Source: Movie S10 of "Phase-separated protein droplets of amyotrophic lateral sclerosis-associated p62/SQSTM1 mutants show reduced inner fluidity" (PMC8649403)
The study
P62 is an adaptor for selective autophagy that also binds KEAP1, a regulator of the antioxidant factor NRF2. The authors compare wild-type p62 with missense mutants in its LC3-interacting and KEAP1-interacting regions, testing partner binding, NRF2 activation, autophagic turnover, and the form and dynamics of p62-positive structures in cells.

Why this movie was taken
It is one of ten time-lapse movies (S1-S10), one for wild-type p62 and one for each mutant. This one shows T350A, a mutant used as a KEAP1-binding-defective control and not listed as disease-related. According to the text, GFP-tagged p62 was expressed in p62-deficient Huh-1 cells (human) by doxycycline treatment for 48 h. Single panel, one fluorescence channel shown in greyscale: bright signal is GFP-p62 T350A. The printed clock reads 25 min in the first usable frame and 2 h 59 min in the last; the frame interval is not stated. Scale bar 10 µm.

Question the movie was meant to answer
How do p62-positive structures made of this mutant behave over time in a living cell, in shape, position and any contact with each other?

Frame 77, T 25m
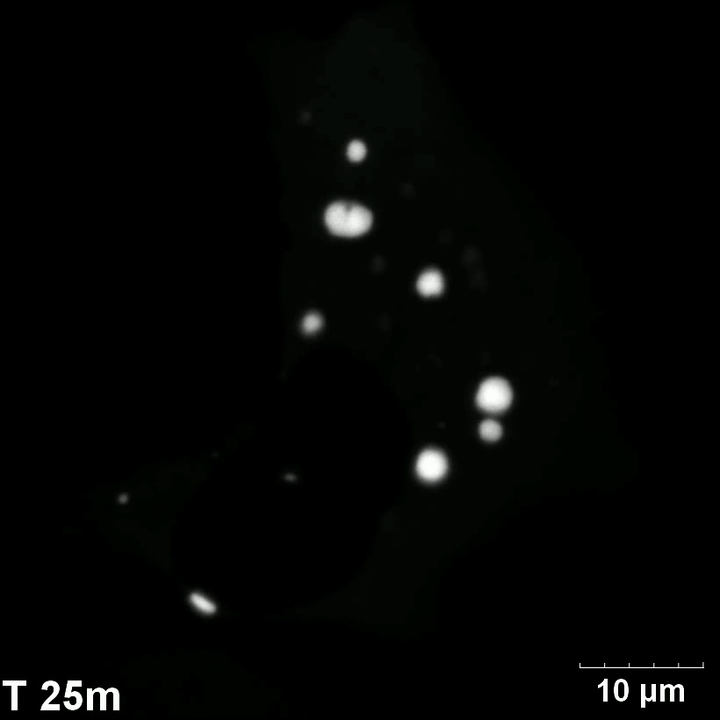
In this p62-deficient Huh-1 cell, the only p62 is the doxycycline-induced GFP-tagged T350A mutant. In other work, p62 polymerises through its PB1 domain into filaments (PMC6978347), and ubiquitin chains drive it into liquid-like condensates (PMC5939046). The condensates collect ubiquitinated cargo, recruit LC3 through the LC3-interacting region, and are degraded by autophagy; they also hold KEAP1, which frees NRF2. T350A does not bind KEAP1, and its bodies in these cells lack it (PMC7782522), but PB1 and the LC3-interacting region should be spared. So the movie asks whether condensates lacking that partner still move, fuse and round up like liquid.

After 48 h of induction, most of the visible p62 is concentrated in a few bodies, with only a faint haze left in the cytoplasm; the large dark area is probably the nucleus, which largely excludes it. Several bodies are smooth and round, up to about 3 µm across, as expected if surface tension shapes them. A larger oval body, about 4 µm long, has a notch in its upper edge. It was a smooth single body a few minutes earlier and nothing joined it, so an organelle or other material that excludes p62 is probably pressing in. Two unequal spheres in the cytoplasm, about 5 µm from the nucleus, nearly touch but remain distinct; another condensate lies against the nuclear edge. A short rod lies at the far end of the nucleus, perhaps squeezed there or less fluid. A single frame cannot establish fluidity; relaxation after contact would.

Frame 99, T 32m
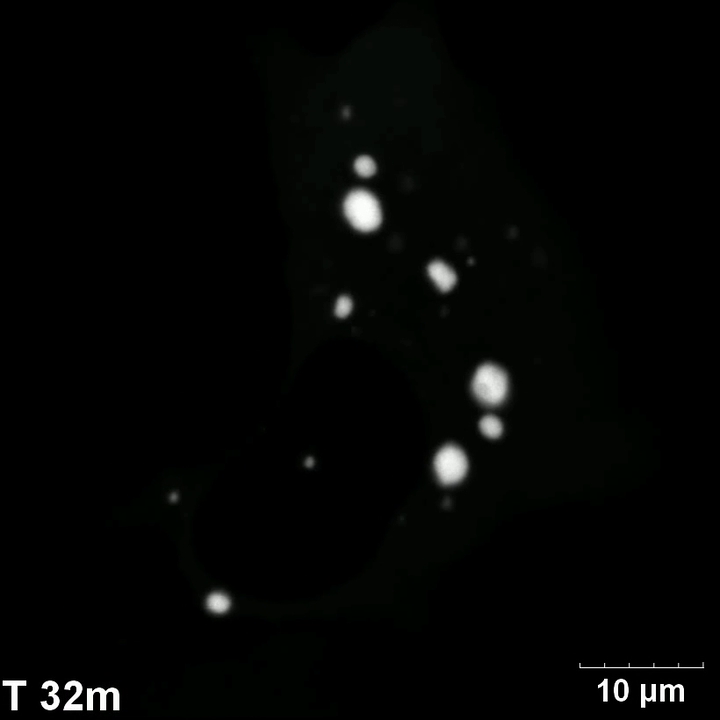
The T350A condensates now behave as soft, deformable bodies, so loss of KEAP1 binding has not made them rigid. The notched body opens its cleft wider at first, then fills it within about three minutes and is nearly round by 31 min. That fits surface tension closing an indentation, probably one pressed in by an organelle since no second body had joined, although rotation could hide a notch in a single optical plane.

The large condensate beside the nucleus is drawn into a teardrop and then broadens again, while others turn oval or angular. Moving organelles or cytoskeleton probably squeeze them, with surface tension restoring their shape. The rod at the nuclear edge shortens from about 2.2 to 1.8 µm while widening from about 1.1 to 1.6 µm, with only small reversals on the way. That suits relaxation toward a sphere, though tumbling toward an end-on view would look similar.

The neighbouring pair stays distinct throughout, so proximity alone does not cause fusion; a thin layer of cytoplasm or membrane may separate them. The uppermost small condensate and the formerly notched one have drawn closer without merging.

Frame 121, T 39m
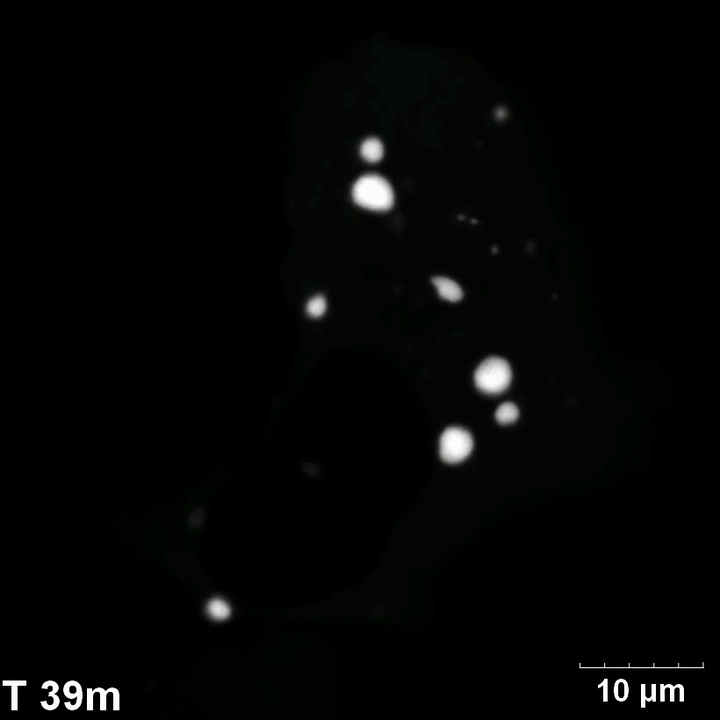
The T350A condensates keep being deformed and springing back, which strengthens the case for a soft, surface-tension-shaped material. The larger member of the neighbouring pair, with a dim patch at 32 min, becomes almost square and then triangular before it is smooth and round by 39 min. The large condensate beside the nucleus is again drawn into a teardrop and nearly recovers. The dim patch was probably an organelle pressing in from above or below. The smaller condensate between the two groups instead thins into a tapered comma, so it may be trapped, pulled or adhering to a membrane.

The upper two condensates separate to nearly 6 µm between centres around 36 min, then return close together, still unfused. Such reversible approaches suggest cytoplasmic jostling, not attraction.

What appears to be one faint punctum travels about 12 µm along the cell's upper margin, mostly after 34 min. Its persistent direction suggests intermittent motor transport or carriage by the reshaping cytoplasm.

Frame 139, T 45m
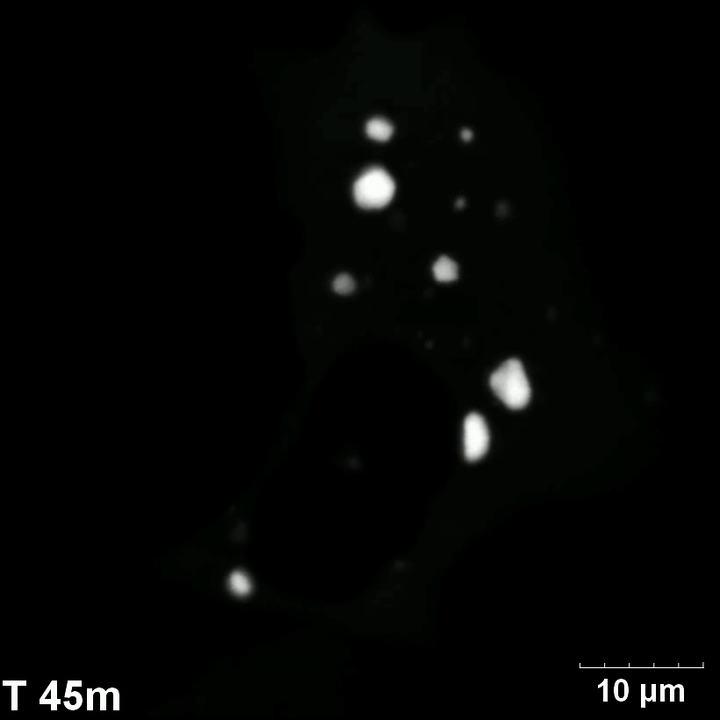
The long-separated neighbouring pair of T350A condensates now appears to fuse, the clearest sign so far that these bodies are liquid-like. The smaller one stretches toward its neighbour at 40 min, joins through a narrow bridge at about 41 min, then is drawn in over the next three to four minutes. A cleft still marks the joined body at 44 min, but by 45 min one rounded-triangular condensate remains, about 4 µm long. Overlap in depth is possible, but the widening neck argues for real coalescence. The slow, incomplete rounding suggests a viscous material, probably p62 filaments whose crosslinks must rearrange, although outside forces also distort it.

The nucleus shifts toward the condensate beside it, which flattens along the nuclear edge to about 2 by 4 µm, so nuclear pressure probably deforms it. The comma-shaped condensate becomes compact again, making lasting attachment less likely. The upper pair approaches and separates unfused, so proximity still does not guarantee fusion.

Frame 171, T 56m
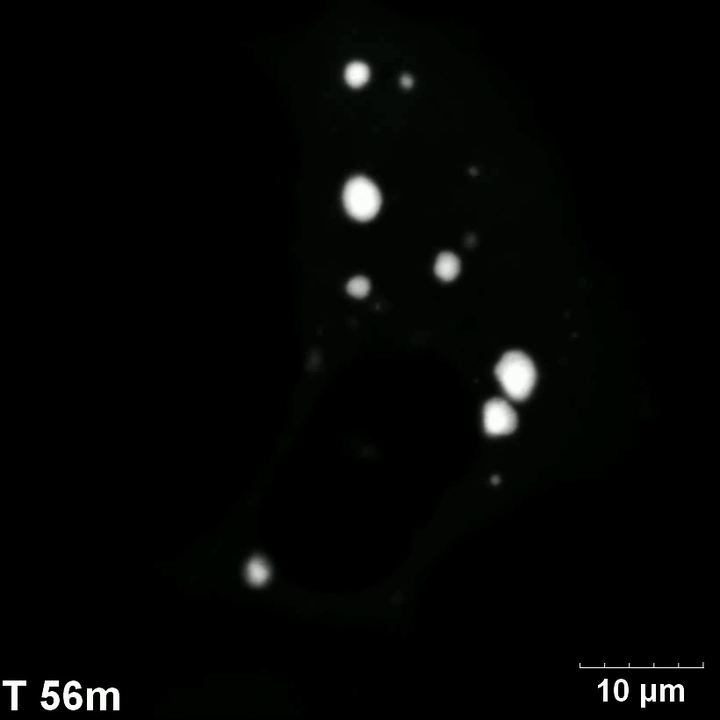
The fused T350A condensate holds together as one body, supporting true coalescence over overlap in depth. It relaxes from a triangle to a smooth oval by 49 min, roughly eight minutes after its bridge formed. A dim cleft crosses it at 52 min and a notch indents its nuclear side at 54 min, but both have largely gone by 56 min. An organelle or filament bundle probably pressed on it, although a residual internal seam is possible. The large upper condensate is likewise notched from about 48 min and smooth at 52 min, so these bodies recover within about four minutes.

The condensate at the far end of the nucleus is approached by a faint speck, which touches it at 49 min, is a small bump at its edge moments later and is gone by 50 min. This is possibly a minor fusion, though so dim a speck could also have left focus.

The condensate flattened against the nucleus becomes compact again, consistent with pressure easing as it shifts along the nuclear edge. It comes almost into contact with the fused body by 52 min and stays there without merging, so something, perhaps trapped cytoplasm or membrane, delays coalescence.

The upper pair drifts to about 10 µm apart, arguing against any tether. A faint punctum, probably the same one throughout, travels about 8 µm along the nuclear edge after 51 min.

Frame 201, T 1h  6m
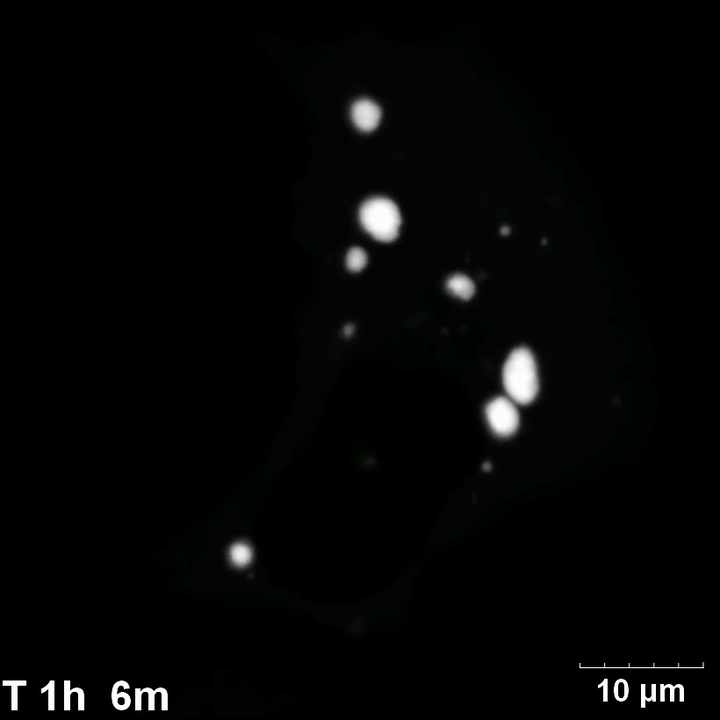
A second probable fusion supports liquid-like T350A condensates. A small satellite, about 1 µm across, circles beneath the uppermost condensate by 1h 1m. By 1h 3m the satellite is gone and the condensate carries a short tail in its place, which is absorbed by 1h 4m, leaving a round body. The small bead merges in at most about three minutes, whereas the larger pair took about eight to relax, as expected if less material has to flow. The recipient's apparent growth exceeds what the satellite could supply, so focus probably contributes.

The large condensate below it develops dim pockets and a ragged lower end at 1h 1m-1h 4m, then largely recovers by 1h 6m, probably after organelles pressed into it. A smaller condensate comes within about 4 µm of it, centre to centre, without merging.

The earlier fused body is squeezed into an oval about 4.6 by 3 µm, yet it and its close neighbour remain distinct, so their barrier to coalescence has lasted roughly 14 minutes.

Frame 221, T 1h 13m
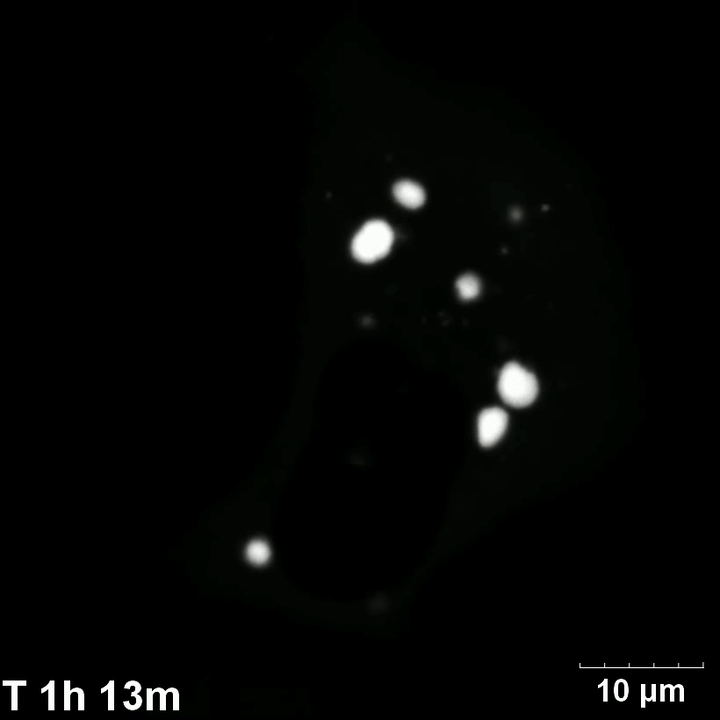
The T350A condensates fuse a third time, and this event is the easiest to follow. The small condensate that had come near the large upper one closes in and touches it by about 1h 8m-1h 9m. A broad neck joins them at 1h 10m, the pair is pear-shaped at 1h 12m, and a smooth oval of about 3.7 by 3.3 µm remains at 1h 13m. Rounding within about five minutes of contact indicates liquid-like flow without KEAP1 binding. The modest final size fits, since a bead about 2 µm across adds little volume.

The earlier fused body is bent, then drawn to a point at 1h 12m, and becomes more compact by 1h 13m. Its neighbour tapers along the nuclear edge, yet the two have stayed unmerged for about 21 minutes. Because similar material fuses nearby, a local barrier, perhaps membrane or a cytoskeletal filament, seems likelier than general hardening.

The uppermost condensate moves about 7 µm toward the newly fused body, stopping short of contact.

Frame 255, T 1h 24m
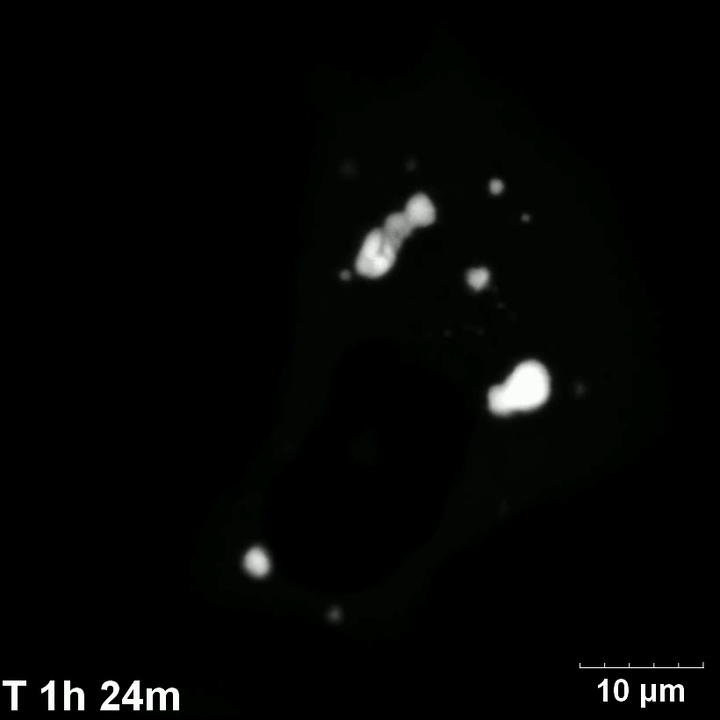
The T350A pair beside the nucleus finally coalesces, the fourth probable fusion here, so whatever kept them apart for about 25 minutes was temporary. The smaller neighbour becomes angular, then a bridge joins it to the earlier fused body at 1h 18m. The contact broadens, a dim pocket between them at 1h 22m closes, and by 1h 24m one bright body about 6 µm long remains, with a lobe not yet absorbed. Deformation probably displaced the trapped cytoplasm or membrane; general hardening now looks still less likely.

The large upper condensate instead loses its oval shape. It elongates from 1h 16m, and its far end dims by 1h 22m, then reaches the uppermost condensate as a faint bridge by 1h 24m, making a chain about 9 µm long. Dark streaks cross the larger body, so organelles or filaments are probably indenting it while material is drawn out, perhaps spreading thinly along a membrane. The chain could be early fusion or only contact; rounding or separation would distinguish them.

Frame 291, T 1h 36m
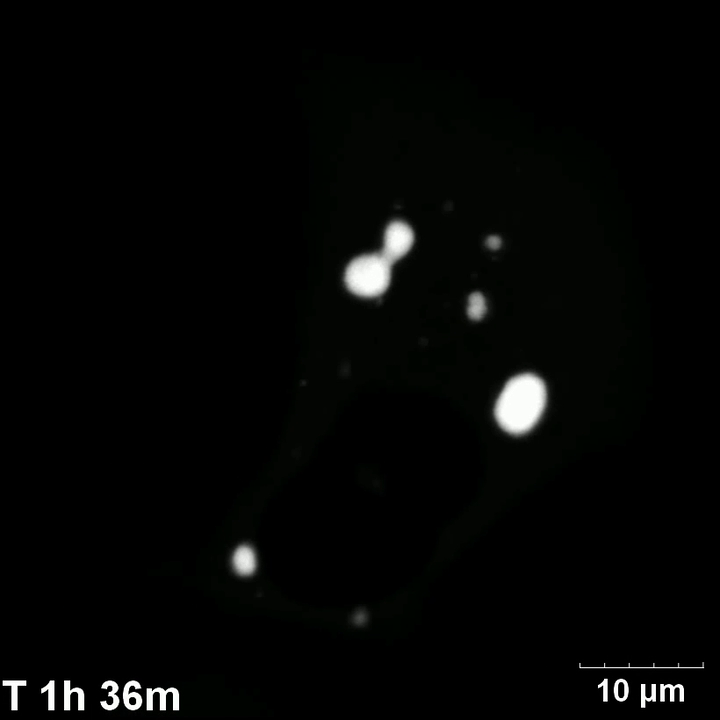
The fused T350A condensate beside the nucleus now behaves as one liquid-like body. It absorbs its remaining lobe by 1h 26m, becomes egg-shaped, then a smooth oval of about 5 by 4 µm by 1h 36m, despite brief elongation at 1h 30m. Eighteen minutes after the bridge formed it is still not round, consistent with a larger volume of viscous material relaxing under outside forces; its saturated signal could hide an internal seam.

The upper chain resolves into a dumbbell. Its faint middle segment merges with the uppermost condensate by 1h 26m, and the dark streaks in the larger body clear by 1h 28m, supporting temporary indentation. The two ends then round up while their connection narrows to a short neck that persists to 1h 36m. Since coalescence normally widens a neck, a filament or membrane may be constricting it, or the bodies may be pinching apart. However, their centres approach from about 5 to 4 µm, which argues against steady pulling.

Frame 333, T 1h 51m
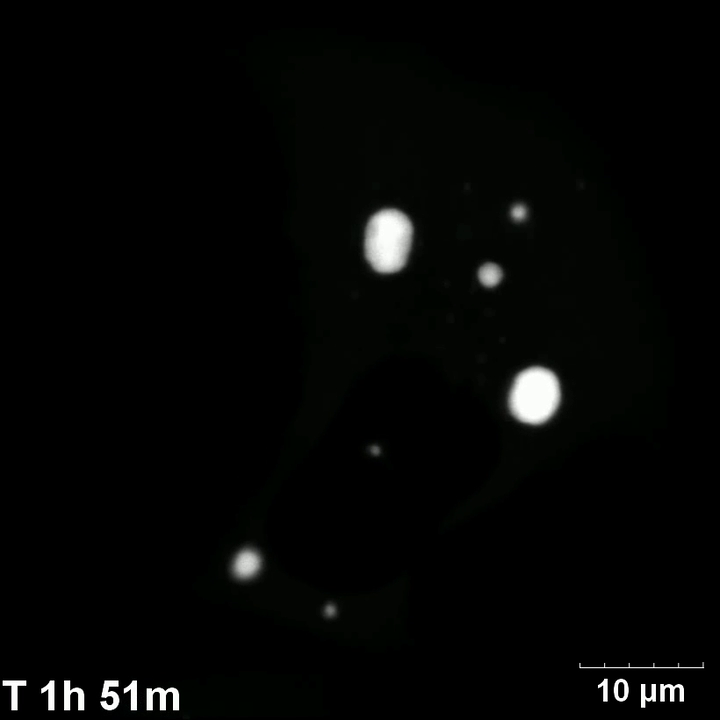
The upper dumbbell of T350A condensates resolves as coalescence, the fifth probable fusion, so the pinching-apart alternative is now unlikely. The neck broadens by 1h 38m, then the smaller lobe shrinks to a bead by 1h 43m and a nub by 1h 45m, leaving one nearly round body by 1h 48m. Material probably drains into the larger lobe because surface tension raises pressure more in the smaller one; a lingering constriction could explain why the neck opened so slowly. The merged body is again oval by 1h 51m, about 5.3 by 4 µm, with faint streaks suggesting renewed indentation.

The condensate beside the nucleus becomes pear-shaped at 1h 43m, yet is nearly round by 1h 51m. One side dims at 1h 48m but recovers, so an overlying organelle or a focus shift is likelier than hardening. A small two-lobed body, which was single and compact until about 1h 34m, keeps its cleft until about 1h 41m and then rounds up. No partner had joined it, so this is probably recovery from a pinch and not a fusion; partial pinching need not divide a condensate.

A punctum sharpens within the nuclear outline and barely moves; it may be nuclear p62, or lie above or below the nucleus.

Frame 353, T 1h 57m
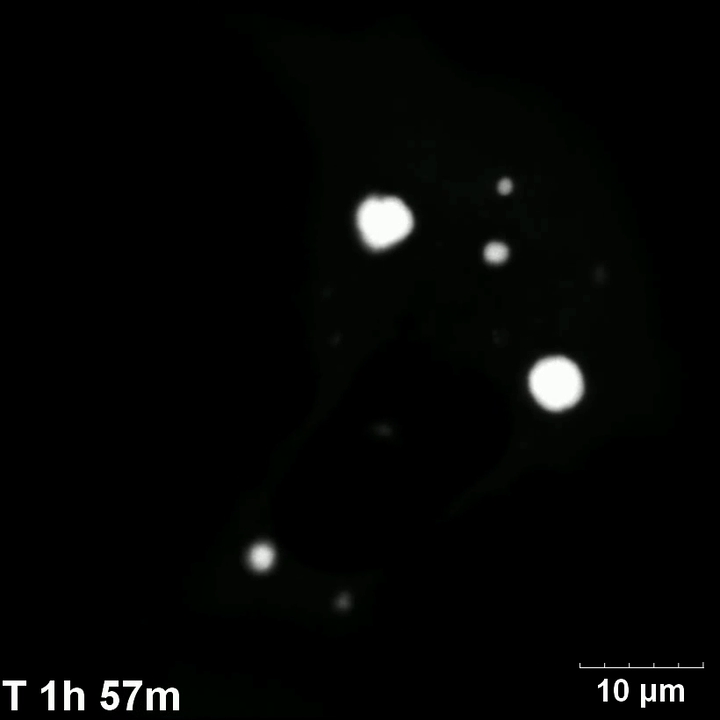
The T350A condensates do not fuse in this interval, but they still flex and recover, so the large fused bodies remain soft nearly 40 minutes after the bridge beside the nucleus formed. That body is stretched and pointed at about 1h 52m and bluntly angular at 1h 54m. By 1h 57m it is a smooth disc about 4.5 µm across, as expected when surface tension outlasts a passing squeeze.

The upper fused condensate loses its dim streaks within about a minute, which favours temporary indentation over a lasting internal seam. It then broadens in the perpendicular direction and keeps a shallow notch in its upper edge at 1h 57m, so neighbouring organelles or filaments probably still press on it.

The small condensate between the two dims and lengthens, then becomes compact and bright again; tilting and focus may contribute. It stays about 5-7 µm from its nearest neighbour, so the lack of fusion here reflects lack of contact. The punctum over the nucleus blurs while other bodies stay sharp, so it lies at a different depth, but its compartment remains unresolved.

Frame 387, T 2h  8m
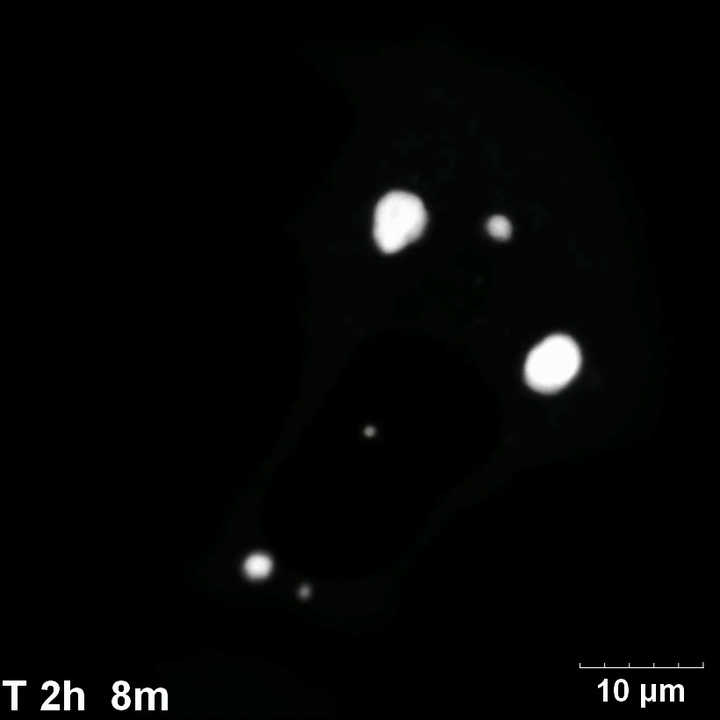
The T350A condensates undergo a sixth probable fusion, this time between two small bodies. The bead, about 1.2 µm across, and its roughly 2 µm neighbour close from about 5.4 to 2.5 µm between centres by 2h 0m. They lie side by side at 2h 2m, form one elongated body at 2h 4m and leave a compact one by 2h 7m. This supports the earlier view that lack of contact had limited fusion, and the quick rounding again suits small volumes. The bead dims beforehand, so overlap in depth remains possible; the expected growth, under 10% in diameter, is too small to settle it.

The large upper condensate dims along one side, then develops a notch and dark pocket at 2h 4m. These largely clear by 2h 7m before it becomes pear-shaped, so probable organelle indentation still deforms it reversibly. The condensate beside the nucleus also loses a dim patch within about three minutes. The punctum within the nuclear outline sharpens but barely moves, suggesting confinement; its compartment stays unresolved.

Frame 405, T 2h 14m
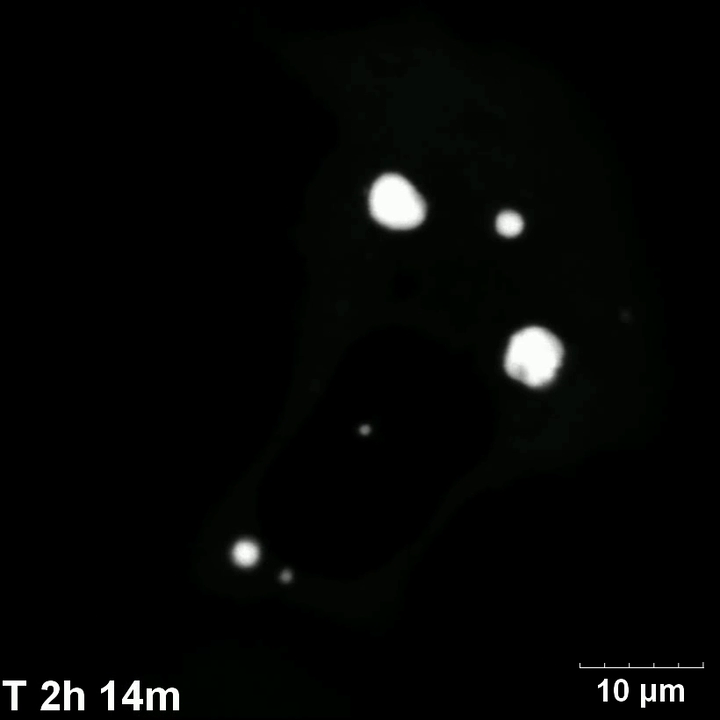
The T350A condensates do not fuse in this interval, but the large ones remain soft: they keep changing shape without breaking up. The upper fused body goes from pear to egg to a pointed triangle by 2h 10m, then develops a dim patch on its lower side around 2h 12m. That patch clears within about a minute, leaving a smooth egg shape, again consistent with temporary indentation by an organelle or filaments.

The condensate beside the nucleus rounds from an oval, becomes angular at 2h 13m and shows a dim, ragged pocket on its nuclear side by 2h 14m. It has shifted about 1.5 µm toward the nucleus, so material caught between them may be pressing into it; recovery is not yet visible.

Lack of contact still explains the absence of fusion. The upper neighbours drift from about 8 to 9 µm apart, while the bead at the opposite end of the nucleus swings from about 6 to 3 µm from its partner and partly back, suggesting jostling rather than attraction.

